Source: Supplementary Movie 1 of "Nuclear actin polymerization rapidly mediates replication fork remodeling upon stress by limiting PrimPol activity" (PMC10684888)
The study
The authors use live and fixed imaging of nuclear actin in cultured human cells, together with DNA replication assays, to ask whether actin inside the nucleus has a role when DNA replication is mildly disturbed by drugs.

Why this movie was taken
It is a reference recording for the probe and imaging setup, using a stimulus already studied for nuclear actin, not a replication-stress drug. U2OS cells (human osteosarcoma) stably express nAC-GFP, a GFP-tagged actin chromobody carrying a nuclear localisation signal, which marks nuclear actin; it is shown here in greyscale. Cells were treated with 750 nM of the calcium ionophore A23187. Spinning-disk confocal stacks (0.3 µm steps over 12 µm) are displayed as volumes, in a single panel. One stack per minute; the printed clock runs from 00:00:00 to 00:17:00. Scale bar 5 µm. The exact moment of ionophore addition relative to the first frame is not stated.

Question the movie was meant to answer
Does the nuclear actin signal change in form or distribution during ionophore treatment, and if so when, where and for how long?

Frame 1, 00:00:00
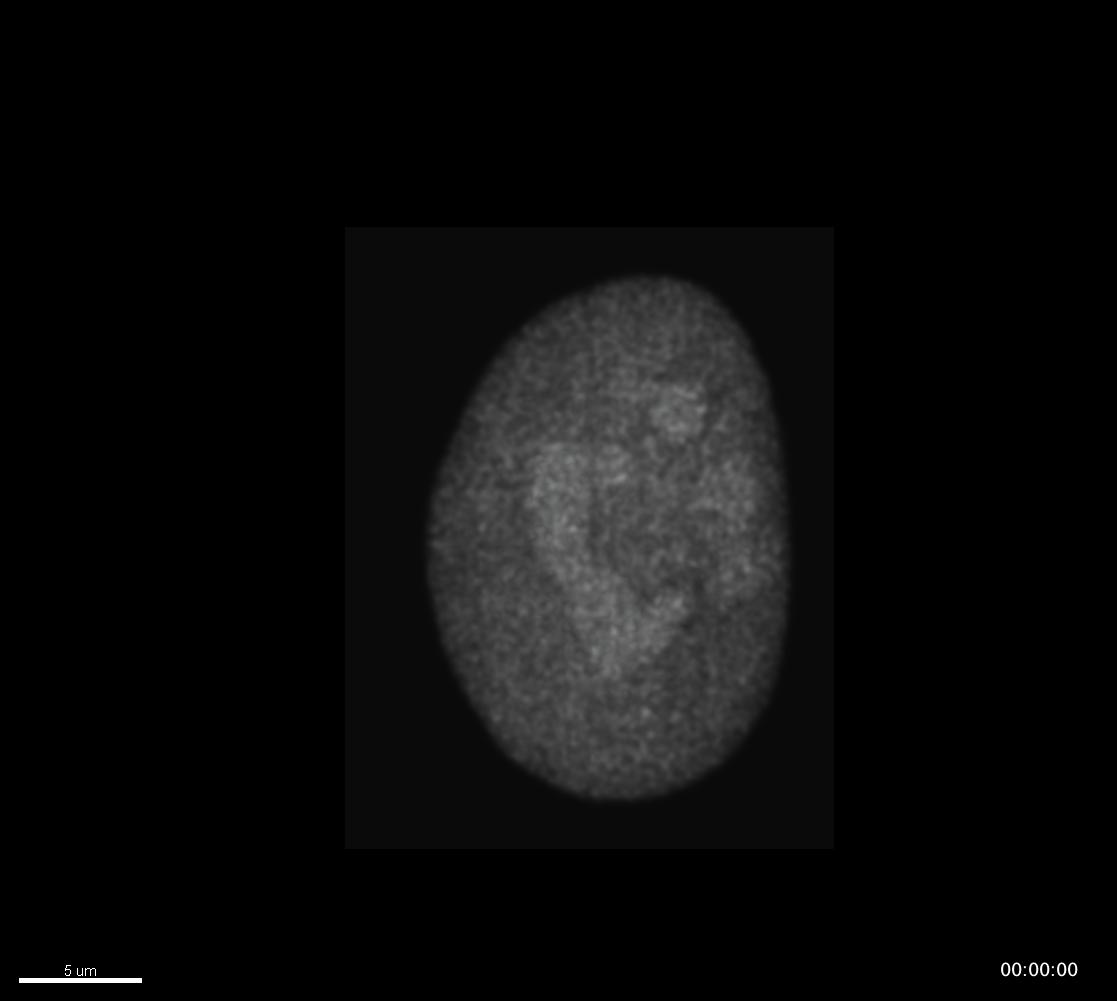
This U2OS nucleus holds its actin mostly without visible filaments: nAC-GFP fills the roughly 15 by 21 µm nucleus as a fine haze, with no fibres and no bright rim at the nuclear envelope. The probe binds endogenous actin, but its nuclear localisation signal also concentrates unbound probe here, so the haze cannot separate monomeric actin, very short filaments and free chromobody. The modestly brighter, irregular bodies, one long and bent and others rounder, are probably nucleoli. Basic localisation signals often draw proteins into nucleoli, so this enrichment need not mean filamentous actin.

In other work, importin-9 carries actin into the nucleus, though whether it does so together with cofilin is now disputed (PMC12860355), and exportin-6 removes it with profilin. The resulting monomer pool supports chromatin remodelling and transcription, while polymerisation is normally limited and brief. A23187 lets calcium cross membranes down its gradient, raising cytosolic calcium, which can spread into the nucleus through the pores. In NIH3T3 cells such a rise triggers rapid, reversible nuclear actin assembly that depends on the formin INF2, beginning about 16 s after ionophore in one example (PMC6872576).

The experiment asks whether this pool polymerises, where, and for how long. The nucleus looks unresponsive so far, although ionophore timing is unknown, so this may be a true baseline or the interval before a response.

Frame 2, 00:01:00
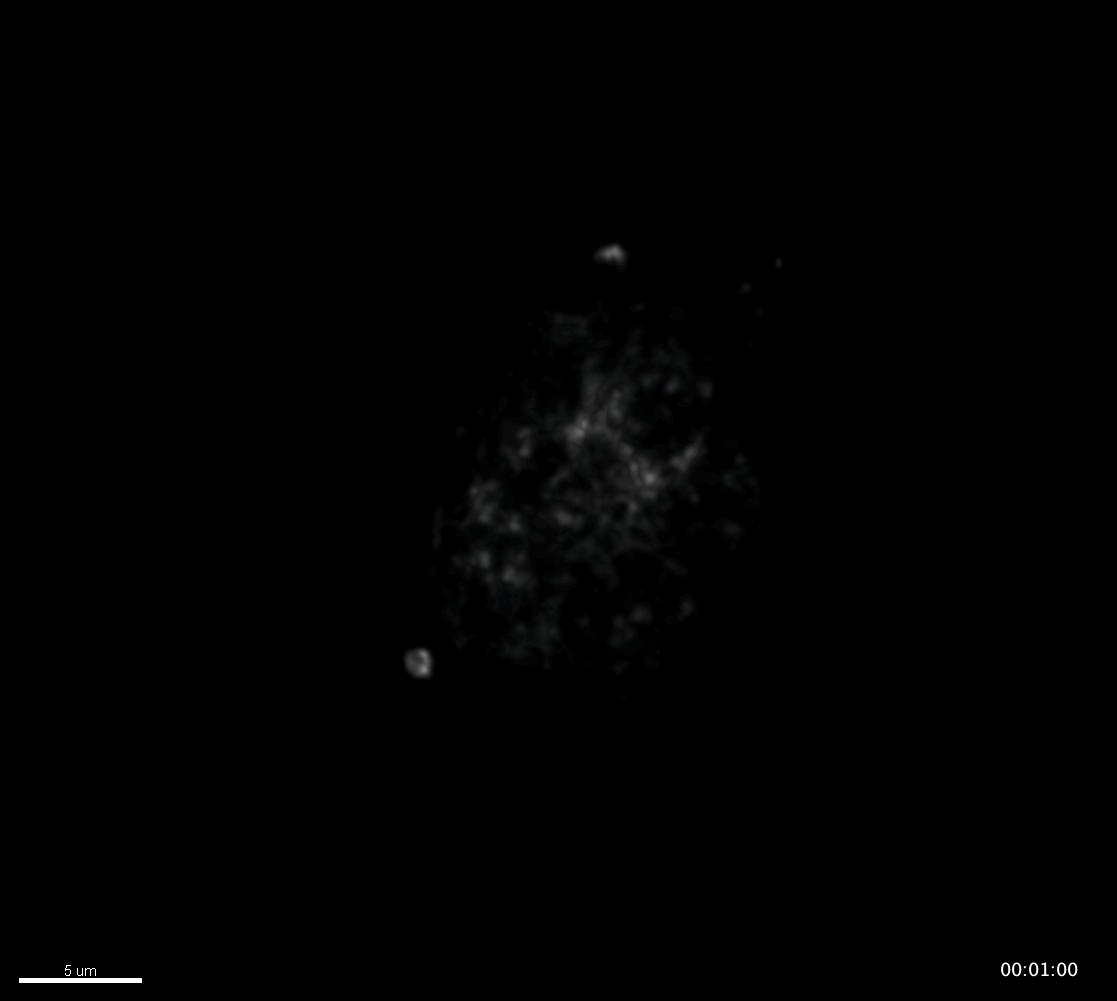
Nuclear actin has probably begun to assemble: within one minute the even haze has given way to a patchy, faintly reticulated nAC-GFP meshwork, with brighter nodes and short strands between dark gaps. The presumed nucleoli no longer dominate, so the pattern itself has changed. The surrounding background also went black, so the display range probably changed and the vanished haze cannot be read as probe loss or monomer depletion.

Such speed suits polymerisation of actin already in the nucleus, with the chromobody gathering on new filaments. Calcium activation of INF2, known from other cells, is a plausible cause, but calcium and formin are not imaged here. The strands are too blurred to prove individual filaments, and the meshwork's smaller extent does not establish nuclear shrinkage.

Two compact bodies, one ring-like and about 1 µm wide, now lie just outside the earlier nuclear outline; they may be extranuclear probe or actin-coated vesicles, but their identity is unresolved.

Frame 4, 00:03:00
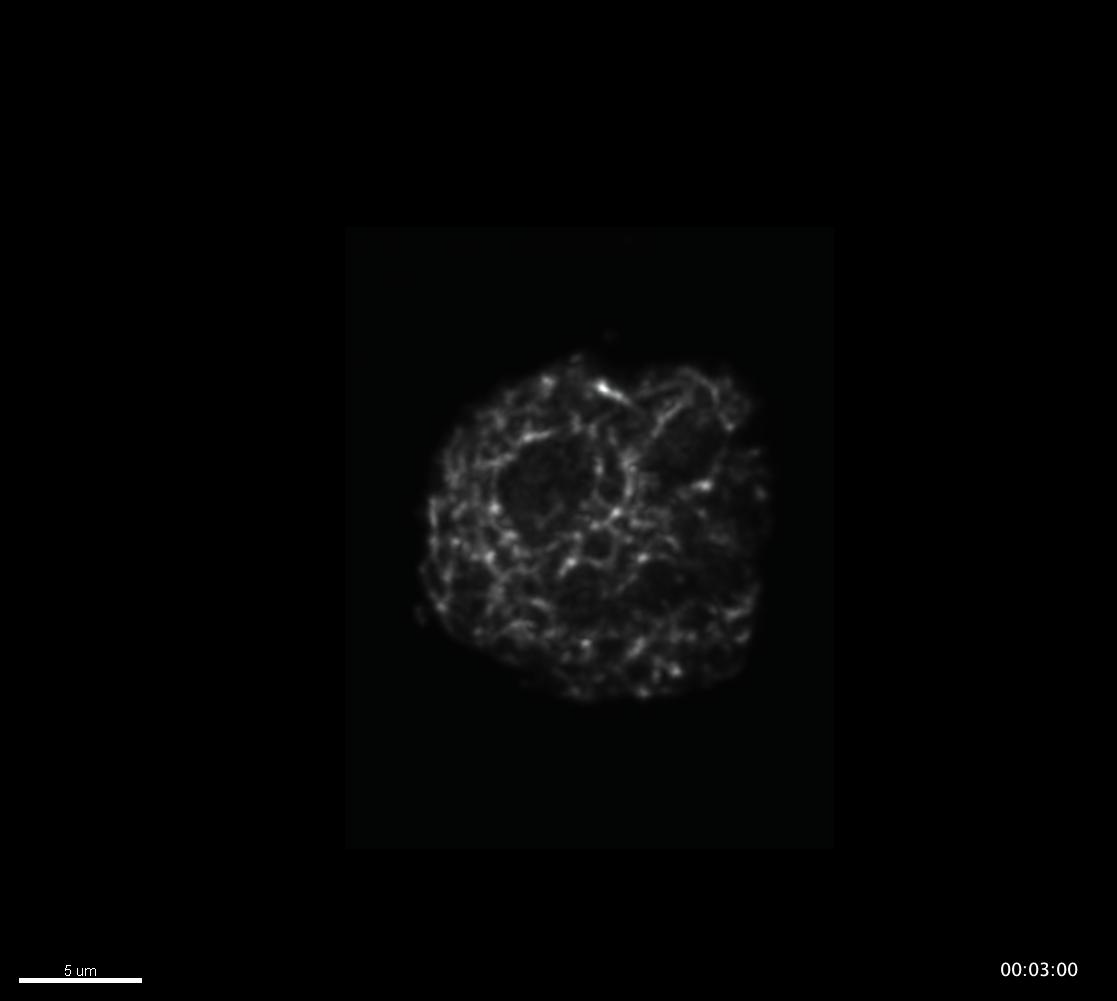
Nuclear actin has now clearly polymerised, which supports the earlier tentative reading. By 00:02:00 distinct curved strands lie mainly in one half of the nucleus and along its edge, and by 00:03:00 a denser network reaches nearly the whole nucleus, with short bundles, branch-like crossings and bright nodes. Strands this blurred are probably bundles, and crossings need not be true branches. The changing display range prevents comparing filament amounts by brightness, but the new fibrous pattern does not depend on it.

The network skirts rounded spaces, the clearest about 4 µm across, that hold only faint haze. These are probably nucleoli, whose dense contents would exclude filaments, so actin assembles through the surrounding nucleoplasm and along the nuclear periphery. In NIH3T3 cells calcium-induced filaments grow inward from the inner nuclear membrane and need INF2 and the envelope protein SUN2 (PMC6872576, PMC11549082). Peripheral strands fit that, though neither protein is imaged.

The nucleus now looks rounder, about 14 to 15 µm across, with a notch beside a bright bundle. The two extranuclear bodies apparently moved inward by about 2 to 3 µm between 00:01:00 and 00:02:00, as if drawn in with the nuclear edge. That favours real contraction or rounding of the cell around the nucleus over a focus shift alone, while a part for nuclear actin forces remains possible.

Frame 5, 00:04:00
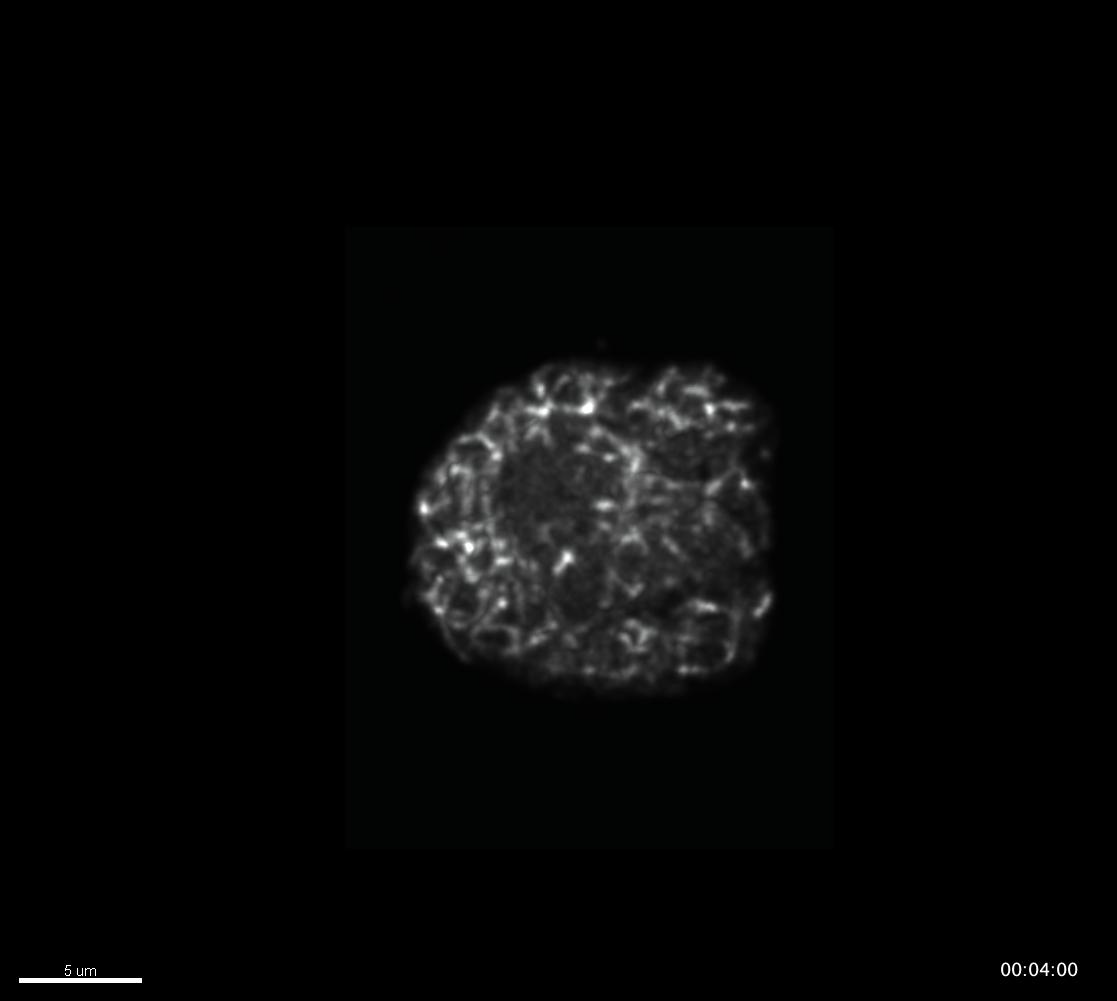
The nuclear actin network persists at near full extent but has rearranged almost completely within a minute. Visible strand length falls by only about a tenth, and apparent strand width stays the same, so filaments are turning over rather than measurably gathering into fewer, thicker bundles. The network now shows short, bright rods, nodes and loops about 1 to 2 µm across, densest along the nuclear periphery. Few strands can be matched across the minute: the bundle beside the notch is no longer recognisable, whereas a short central rod and the junction flanking the largest rounded space remain. This suggests rapid turnover around some longer-lived sites, although drift or rotation of the nucleus could also break the match.

The bolder look of the rods partly reflects a brighter display, and finer bundling below the resolution of the microscope cannot be excluded. Continued formin-driven assembly balanced by disassembly would produce such a steady but changing network, but neither process is imaged separately. The loops may outline chromatin domains or small nuclear bodies. The largest space still excludes most filaments, supporting the nucleolar reading, though its border is now less continuous. Nuclear size changes little, so the rearrangement does not require further shrinkage.

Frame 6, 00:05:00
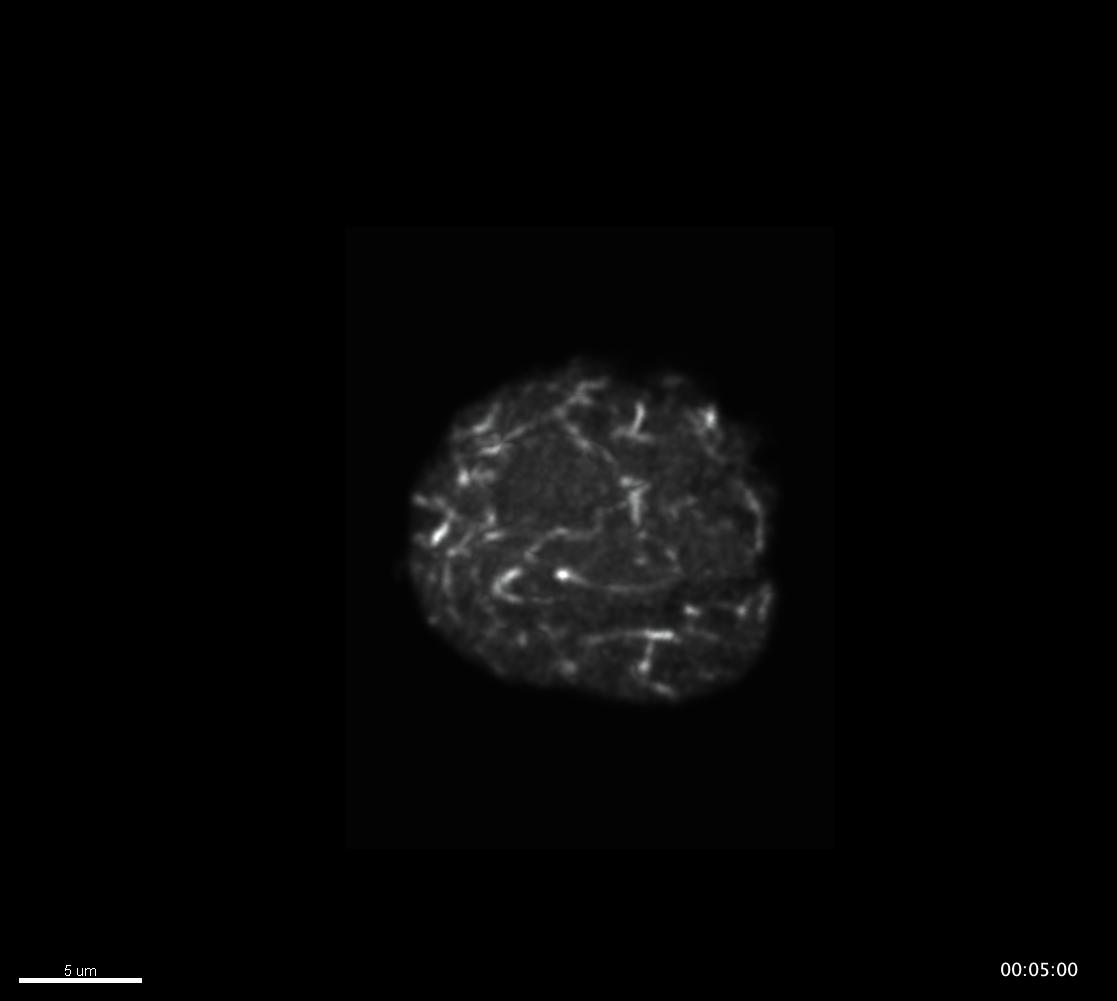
Nuclear actin has probably passed from net assembly to net disassembly. Within a minute roughly a third of the visible strand length has gone, mostly from the fine mesh, leaving sparser, separate strands, some gently curved and nearly 5 µm long, across a more even nAC-GFP haze. The nuclear outline barely changes, so shrinkage does not explain the loss. The haze fits probe and actin released from filaments, but brightness cannot prove this. Merging of short filaments into longer ones could also thin the mesh, though the remaining strands are not measurably wider.

Survival is selective: the junction beside the largest rounded space persists, and thin strands still follow that space's border, supporting an enduring obstacle such as a nucleolus. The central rod may have become the bright spot with a long, curved tail, though the match is uncertain.

Cofilin severing, with formin activity falling as calcium is pumped out, could dismantle fine filaments first while bundled ones resist; in purified systems, bundling by fascin strongly slows disassembly by cofilin (PMC10949937). Neither calcium nor these proteins are imaged.

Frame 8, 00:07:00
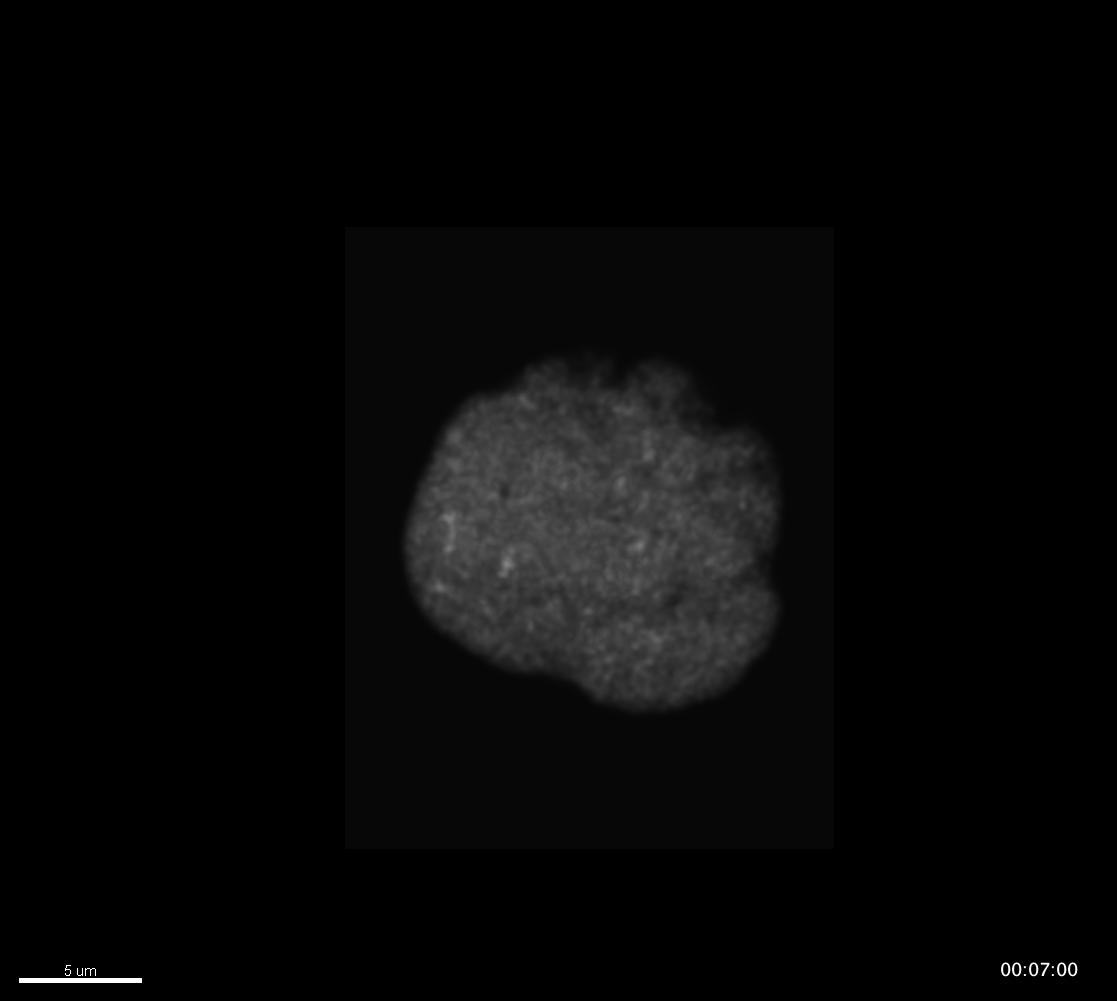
Nuclear actin has almost completely disassembled, confirming the switch suspected at 00:05:00. By 00:06:00 the long strands have mostly given way to dots and rods about 1 µm long, although a few longer ones remain: a bent strand about 2 µm long, and a faint streak more than 5 µm long where a long strand lay a minute earlier. The bright remnants lie preferentially where the network was brightest, including the junction beside the former rounded space, so thicker parts seem to outlast the rest by about a minute. By 00:07:00 only a few faint remnants stand out from an even nAC-GFP haze. The display range has shifted again, but the lost fibrous contrast within the nucleus is real. The visible network thus lasted roughly five minutes.

A 5 µm filament holds nearly 2,000 subunits, too many to fall from its ends alone within a minute at spontaneous rates. Severing by cofilin would solve this, but so could faster loss from ends: with purified yeast proteins, cyclase-associated protein and cofilin together remove about 44 subunits per second from a filament's pointed end (PMC6876572). The broken remnants fit severing, the fading streak fits thinning of a bundle, and neither protein is imaged. The freed monomers could stay in the nucleus or be exported; nAC-GFP cannot tell.

The nuclear outline has become more lobed, with deeper indentations, without obvious shrinkage. Losing internal support might contribute, but cytoplasmic contraction or calcium-driven cell rounding could also do this.

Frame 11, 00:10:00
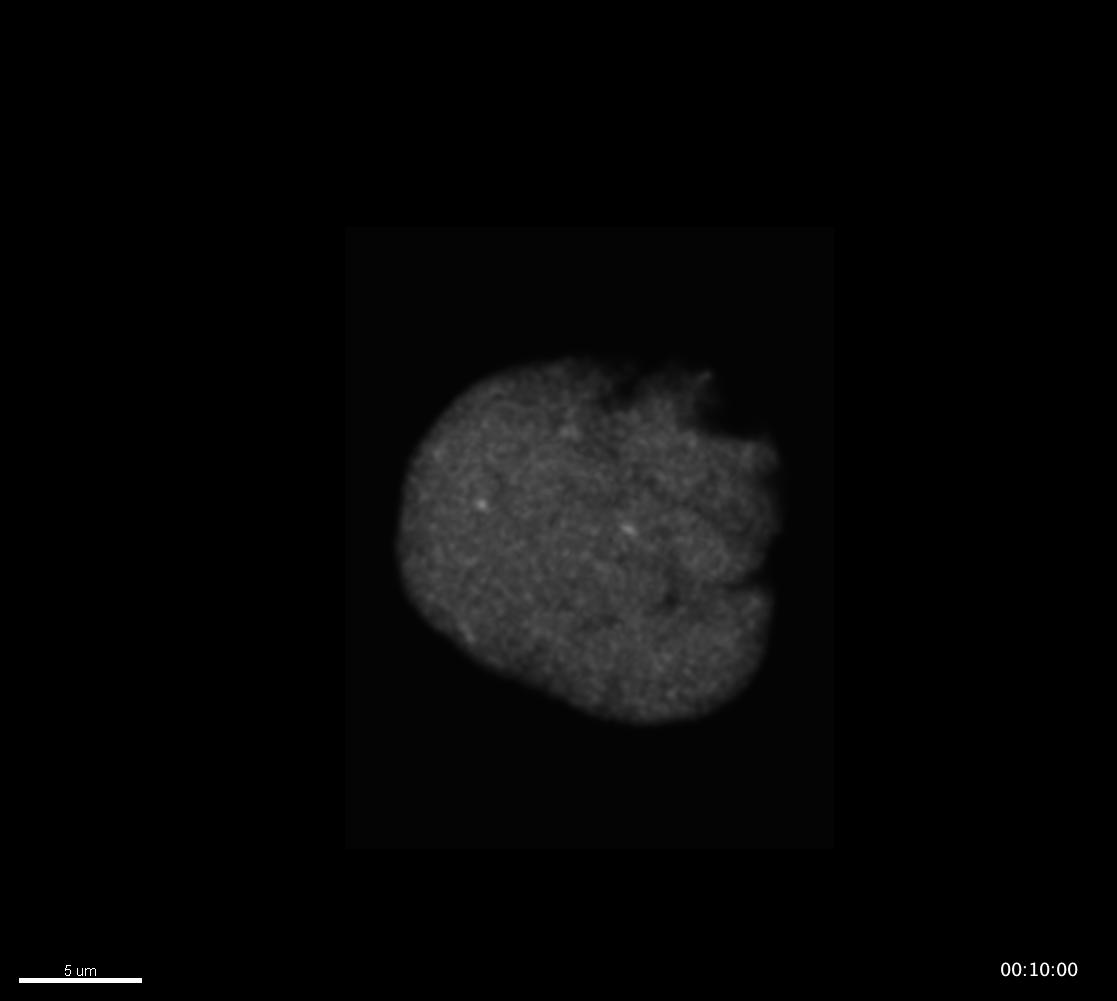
Nuclear actin stays almost wholly unpolymerised for these three minutes, so the response has ended rather than paused. A23187 was probably still present, which would mean the cell shut assembly off itself, perhaps by pumping calcium out or by INF2 returning to its inhibited state; neither is imaged.

Turnover continues on a small scale. A bright rod about 1 µm long near one side of the nucleus at 00:09:00 is gone by 00:10:00, when two compact dots stand out. One of these dots is near the centre, where earlier stacks show only weak or indistinct spots, so it is probably a brief focus and not a lasting structure.

Recovery may be incomplete: the probe haze is even, without the brighter presumed nucleoli of the first frame. Meanwhile the lateral notch has deepened into a cleft, while the dent on the opposite side has smoothed out. Because this reshaping continues after the network has gone, visible nuclear filaments probably do not drive it; cytoplasmic forces are likelier. The ragged indentations may partly reflect clipping of the displayed volume.

